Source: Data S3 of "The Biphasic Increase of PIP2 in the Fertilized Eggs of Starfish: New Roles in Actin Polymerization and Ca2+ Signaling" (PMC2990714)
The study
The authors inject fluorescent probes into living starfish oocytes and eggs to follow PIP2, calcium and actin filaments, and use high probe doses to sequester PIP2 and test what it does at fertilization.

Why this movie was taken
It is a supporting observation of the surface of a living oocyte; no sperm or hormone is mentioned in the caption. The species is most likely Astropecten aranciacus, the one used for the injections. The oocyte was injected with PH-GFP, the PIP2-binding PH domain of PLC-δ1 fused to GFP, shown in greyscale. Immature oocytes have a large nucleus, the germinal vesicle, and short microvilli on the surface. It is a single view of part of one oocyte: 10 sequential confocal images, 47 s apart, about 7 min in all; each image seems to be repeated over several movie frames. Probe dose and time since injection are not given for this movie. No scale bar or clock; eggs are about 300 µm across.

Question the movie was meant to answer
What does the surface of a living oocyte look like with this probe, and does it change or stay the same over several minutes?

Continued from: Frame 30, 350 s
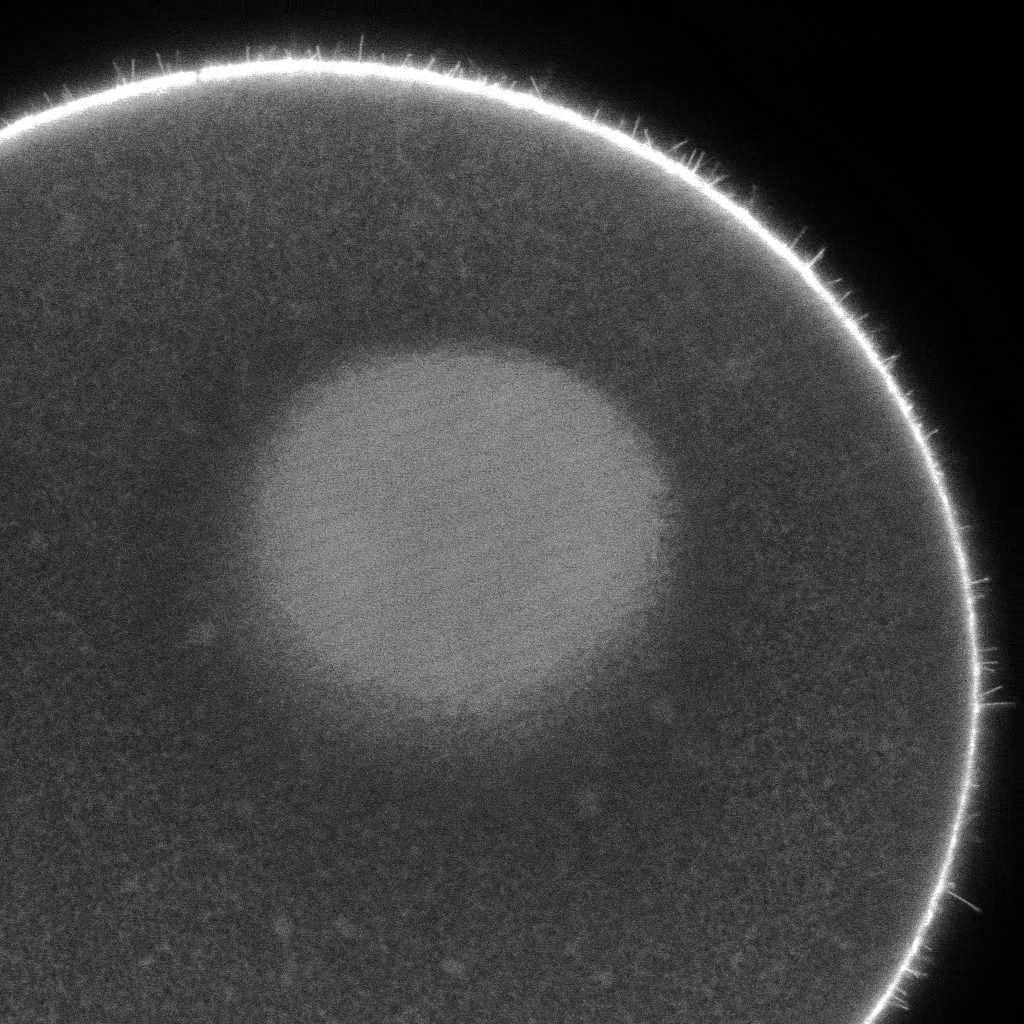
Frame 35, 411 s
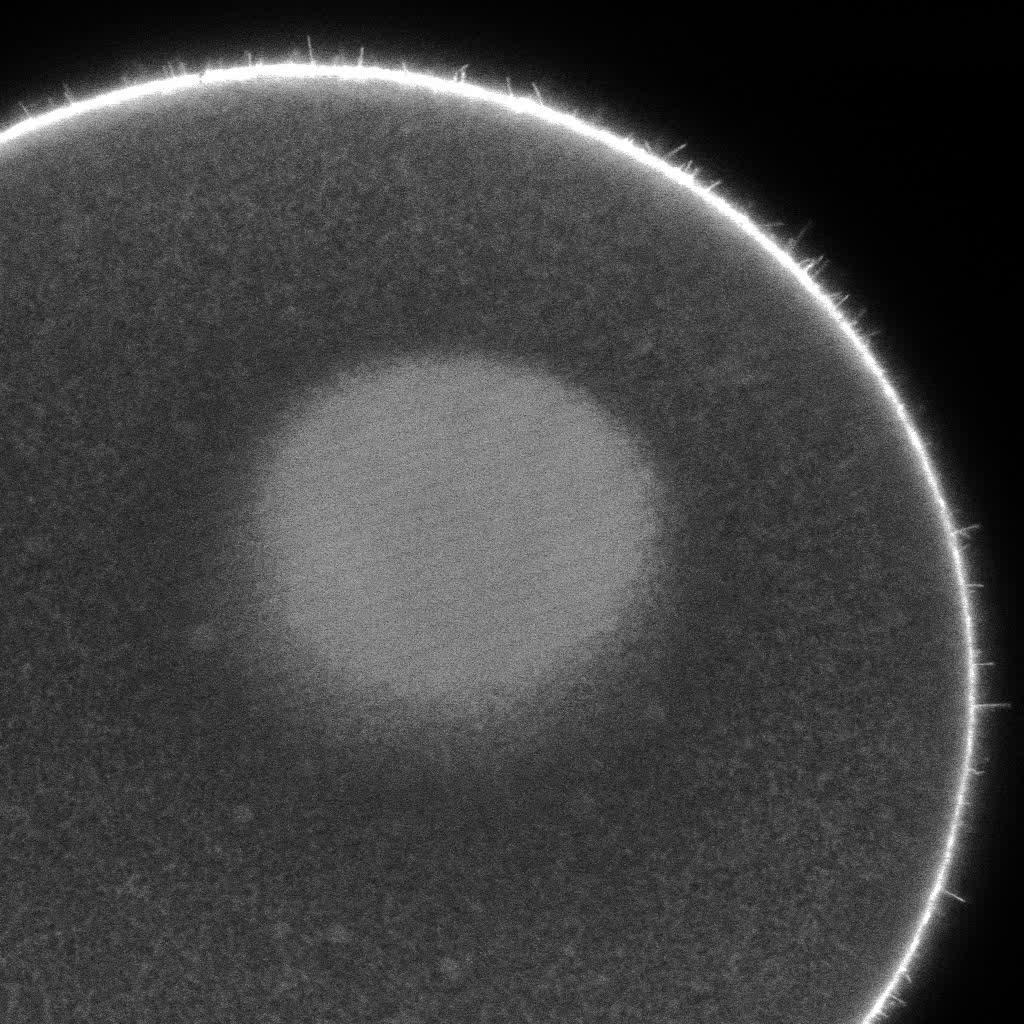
The oocyte is now losing more protrusions than it gains, although turnover continues and its outline stays steady. Clearly raised spikes fall by about a quarter within one 47 s interval, and the longer ones thin out most. The long PH-GFP-bearing spike low on the right flank has lost about half its length from nearly the same base, while the longest spike just above the mid-flank holds its length and loses a slanted neighbour. Against this trend, a new tall spike stands on top, and one in the persistent cluster on the upper right flank has lengthened from the same base. The stretch below that cluster is now nearly bare. Actin cores probably assemble and disassemble locally, with PIP2-rich membrane following, though tilting could mimic some changes.

The nucleus's profile narrows further as the rim drifts inward, so a small focus change probably continues alongside the drift and could remove some spikes from view. Its boundary is intact, with no sign of maturation, and its signal still creeps up by about 3%. The bright rim shows no gross PIP2 loss during this remodelling, but whether PIP2 or the probe drives it remains untested here.

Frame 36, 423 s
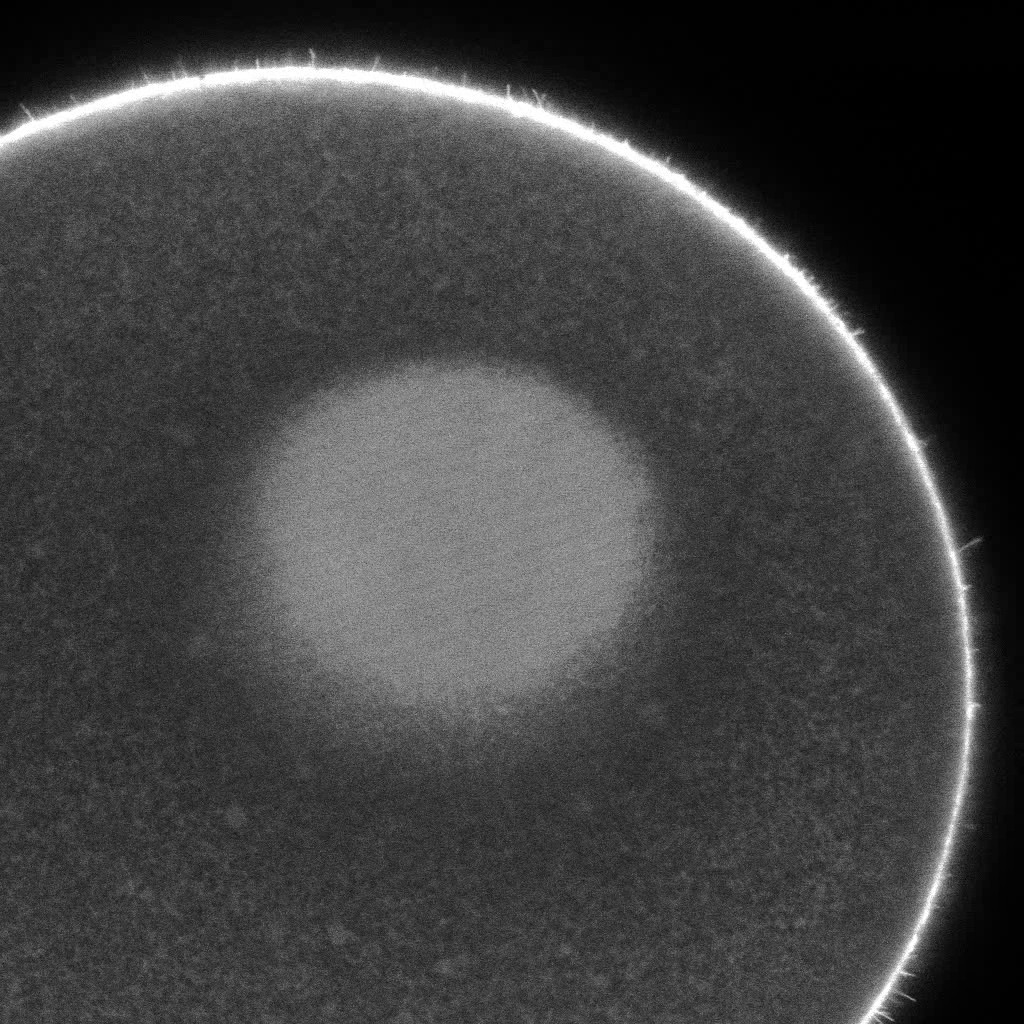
The oocyte now loses most of the long protrusions on its upper right and right flanks within one 47 s interval, sharply deepening the net loss that began in the previous one. The dense PH-GFP-bearing clusters are reduced to stubs, and the longest spike near the mid-flank is a stub at almost the same base, as expected if its actin core disassembled or was drawn inward. The straight spike lower on the right flank has likewise gone or shrunk to a stub. Elsewhere a slanted spike on the flank and a small group near the top remain, while a few spikes at the lowest visible part of the flank have lengthened.

So many neighbours disappearing together weakens my view that each core is controlled independently; a regional cortical signal is possible. However, the nucleus and the top of the rim sit slightly lower, the nuclear profile is again a little smaller and some cytoplasmic bodies fade, so drift or a focus change may have taken many spikes out of the section.

The rim stays bright, so I see no gross PIP2 loss accompanying the bare stretch, though saturation limits this. The germinal vesicle remains intact and still gains about 3% in signal; this gives no sign of maturation, but an intact nucleus cannot exclude its earliest steps.

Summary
This immature oocyte keeps PIP2 mainly in its plasma membrane, where PH-GFP forms an almost continuous, bright rim. Actin assembly probably pushes this membrane out into microvilli and longer protrusions, and disassembly withdraws them, though actin is not labelled. The movie holds ten distinct images 47 s apart, so each step described is one interval. At 0 s the oocyte shows one clear spike; by 73 s spikes are scattered along much of the surface, and by 133 s nearly all of it carries them. Clearly raised spikes rise from two or three to about 40 by 242 s and stay near that number to 350 s while individual ones lengthen, shorten and vanish; the longest reach 12 to 13 µm if the oocyte is about 300 µm across. They then fall by about a quarter by 411 s and by almost half again by 423 s, mostly on the upper right and right flanks.

The germinal vesicle brightens in every interval, about 80% in all, and slows without reaching a plateau, probably as soluble probe enters. It stays intact, without visible meiotic resumption. Its profile shrinks throughout while the rim moves inward and the saturated band narrows, so the section probably shifted as well as drifted; this could alter spike counts.

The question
The movie answers this partly. The oocyte's surface is a PIP2-probe-rich membrane bearing fine protrusions, and it changes within minutes while the overall outline holds. Spikes multiply to 242 s, turn over to 350 s, then decline. Changes at nearly fixed bases, noted at 193, 290, 350 and 411 s, best support real growth and shortening, by up to 6 to 8 µm in one interval. The scattered glare outside the rim stays constant, so unmasking does not explain the early rise. Tilt, drift and the 47 s interval prevent firm rates or lifetimes. Rim saturation rules out only gross PIP2 loss. With no actin label or low-dose control, the movie cannot show what drives the turnover or whether it occurs without the probe or illumination. In the paper's fertilization movie, an egg with RFP-PH has a smooth rim before its envelope lifts and many long spikes afterwards, so a PH probe does not always raise visible spikes; stage and tag differ, so it is not a control for this oocyte.

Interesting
First, spikes multiply while the germinal vesicle fills with probe. The oocyte may still be equilibrating, or recovering, after recent injection, but the spikes later decline while filling continues, so the two are not tightly linked. Another possibility is early maturation: in starfish, actin-filled spikes appear one to two minutes after 1-methyladenine and disappear when the germinal vesicle breaks down (PMC7158055). No hormone is mentioned, so this is a low-confidence guess, but an intact nucleus over seven minutes does not exclude it. Different delays after injection, a PIP2-nonbinding PH-GFP mutant, a membrane dye in uninjected oocytes and a later check for nuclear breakdown would separate these.

Second, neighbouring protrusions mostly behave differently until the last two intervals, when those over a broad stretch disappear or shorten. This could mean a regional cortical signal acting over local actin control. I have low confidence because the section shifted. Fast z-stacks with an actin probe and a calcium indicator would separate retraction from loss of focus.

Third, the rim carries a narrow notch on the upper left at a nearly fixed site, where the outline also steps. It is faint early, clear by 133 s, deepest at 350 s and shallower by 423 s. Its persistence favours a fixed membrane fold or scar, perhaps from injection, over a brief exocytic event, though a PIP2-poor patch remains possible. I am confident of the notch but not its cause. Unsaturated imaging with a general membrane marker would distinguish lipid loss from membrane shape.

